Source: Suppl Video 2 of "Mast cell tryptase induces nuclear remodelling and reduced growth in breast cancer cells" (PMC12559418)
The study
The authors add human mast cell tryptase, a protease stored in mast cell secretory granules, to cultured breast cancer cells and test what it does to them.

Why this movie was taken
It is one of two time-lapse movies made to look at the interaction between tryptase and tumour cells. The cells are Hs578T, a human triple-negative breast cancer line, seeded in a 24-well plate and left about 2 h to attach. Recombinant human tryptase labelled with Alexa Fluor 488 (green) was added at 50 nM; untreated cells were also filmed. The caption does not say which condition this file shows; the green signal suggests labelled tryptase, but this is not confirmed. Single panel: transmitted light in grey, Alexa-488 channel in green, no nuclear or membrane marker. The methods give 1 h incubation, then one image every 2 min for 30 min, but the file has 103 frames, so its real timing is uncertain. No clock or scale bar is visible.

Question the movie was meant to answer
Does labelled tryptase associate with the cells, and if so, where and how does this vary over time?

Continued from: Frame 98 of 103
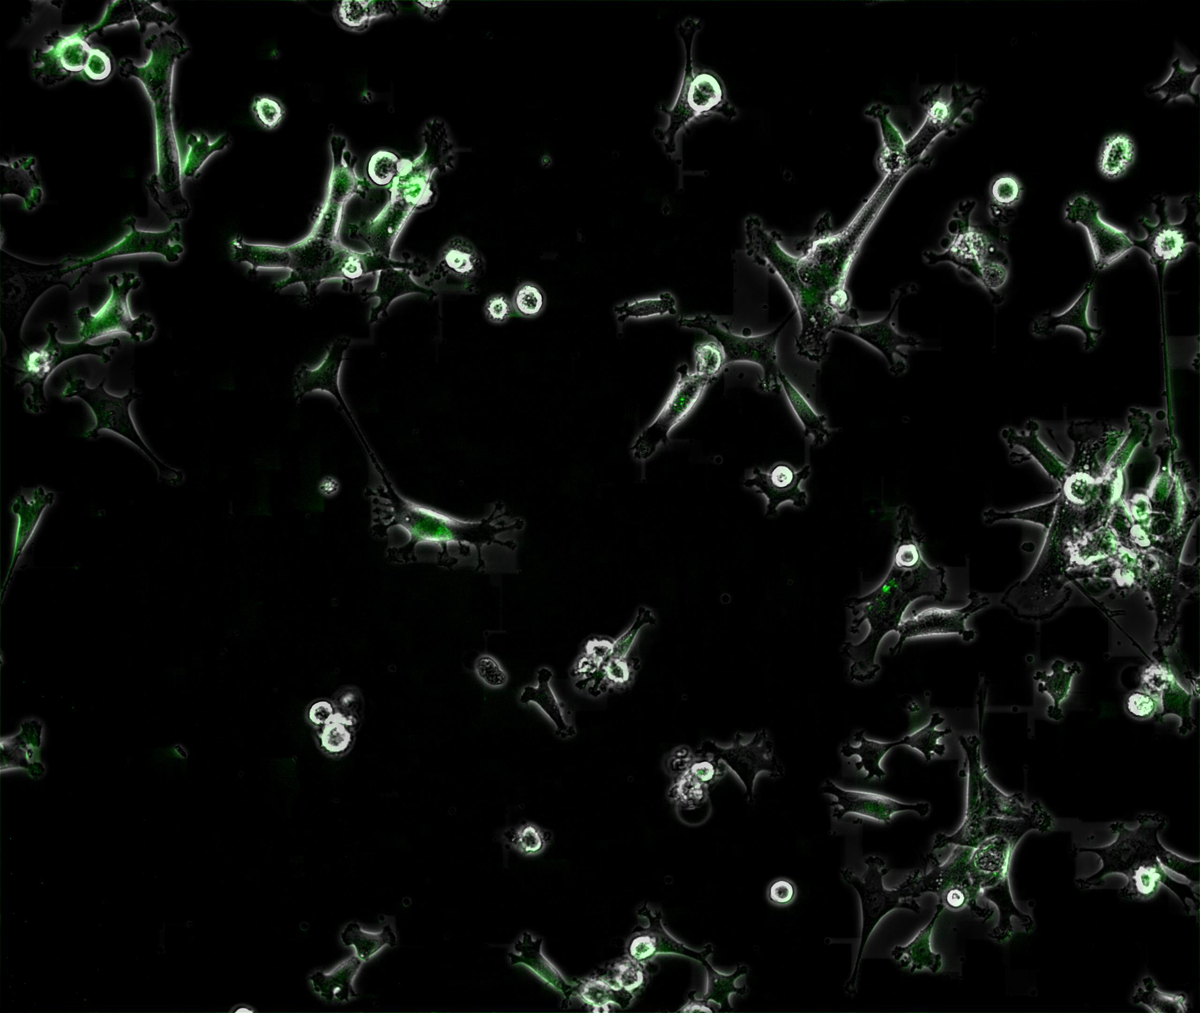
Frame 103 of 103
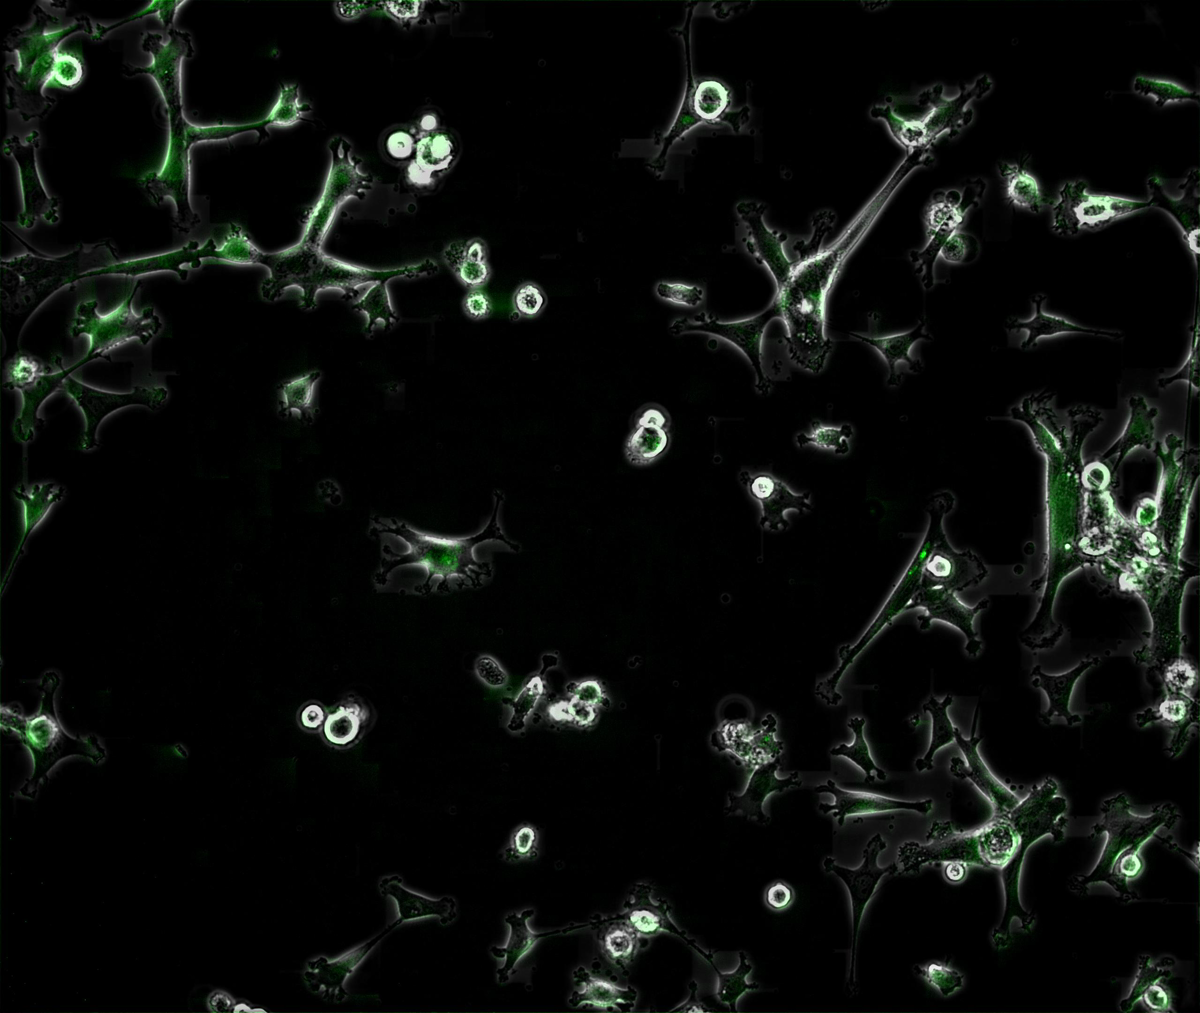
Adhesion failure and re-spreading continue to the last frame. In the upper left, the spread cell carrying round bodies rounds up by frame 100 and loses its last foothold by frame 102, leaving a clump of smooth spheres; stacked cells or large blebs are both possible. The cells it left join their left-hand neighbour into a chain by frames 101–102. Left of centre, the stellate cell's long process parts by frame 101 and its far end survives as a small separate cell. The passenger-bearing cell near the central chain collapses abruptly at frame 103, again fitting actomyosin recoil.

One of the far-upper-left paired spheres flattens by frames 101–102 while the other stays round, as a daughter re-spreading first would; with the matching sphere sizes this makes division likely, though no chromosome marker confirms it.

If tryptase is present, the bright spots remain with their elongating cell, and a flat cell at the right-edge group shows broad signal that thickness explains poorly. Over the movie, signal summed over the field rises about sixfold and signal per unit of cell area about threefold, even as cells flatten, most steeply before about frame 85. Cell-associated label has therefore accumulated unevenly; binding, uptake and autofluorescence remain unseparated.

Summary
Hs578T cells spread when actin-driven protrusions form holdfasts on the substrate, and they recoil when contractile tension, probably actomyosin, exceeds adhesion. At frame 1 most were rounded. By frame 30 many had become fans, stars and spindles, and by the end cell-covered area had grown from about 16 to 28% of the field while phase-bright rounded material had nearly halved. This progress was repeatedly reversed. Processes and sheets collapsed within about one frame (frames 24–25, 41–42, 52–53, 83–84), and several cells re-spread, so rounding alone did not mean death. Contacts were temporary: the central chain joined by about frame 58 and was partly dismantled at frames 78–79, a left-hand junction held from about frame 64 to 77, and the right-edge group compacted at frames 90–91 and later spread again. One snapped tail left a small rounded fragment (frames 92–93). A few cells grew clear blebs or balloons (from about frames 24, 57, 70 and 94), probably membrane injury. Two round cells gave way to pairs of equal, smaller bodies whose volumes roughly add up (frames 36–38 and 94–96); the second is a likely division, the first less certain. The frame interval is uncertain, so no reliable hours or rates can be given.

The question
Largely yes, if this is the treated condition. Label is associated with cells, unevenly, and it accumulates. Field-wide signal rises about sixfold, signal per unit of cell area about threefold, and nearly dark cells fall from about half to almost none. The rise is steepest before about frame 85. It occurs while cells flatten, so thickness cannot explain it, though thickening adds local brightening (frame 29). The clearest internalisation candidate is a bright spot that appears about frame 32, roughly doubles by frame 50, stays with one cell through every shape change to frame 103, and becomes a cluster of puncta. Signal also sits centrally in a stellate cell (frames 67–103). In melanoma cells, added tryptase enters by dynamin-dependent endocytosis and reaches the nucleus (PMC6736983); neither can be seen here. The companion movie has no Alexa channel, so it cannot exclude autofluorescence. It does show cells with tethers and abrupt shortening in transmitted light, so such remodelling should not be credited to tryptase; its condition is not stated, and its cells start already spread.

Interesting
1. Similarly flat cells differ in signal (frames 56, 79, 103), and the upper-left cells stay brightest. They could differ in binding sites, endocytosis or autofluorescence, and uneven illumination may add to it. I am fairly sure of the rise and the difference, unsure of the cause. Film unlabelled, dye-only and heat-inactivated controls in the same channel, compete with unlabelled tryptase, then use confocal imaging with surface-fluorescence quenching, dynamin inhibition and incubation at 4 °C.

2. Round cells ride on flat ones and are carried along (frames 52–56, 79, 103). Two rounded cells became one oval at about frame 43, which stayed a single body, spread and rounded repeatedly, and resolved into a flat cell with several spheres only at frames 91–97. So long a union favours engulfment with release, or fusion, over brief stacking, but stacking is not excluded. Engulfment driven by Rho/ROCK contractility is known in other breast cancer cells (PMC12524069). Mix cells with two membrane colours, add a nuclear marker, image in three dimensions and inhibit ROCK.

3. Rounding is often abrupt and reversible, so endpoint counts of round cells may overstate death. I am confident about reversibility, less so about its mechanism, which could be stored tension, weak early adhesion or matrix cleavage by tryptase. Track actin and paxillin with a viability dye, inhibit myosin II, and compare active with inactive tryptase.

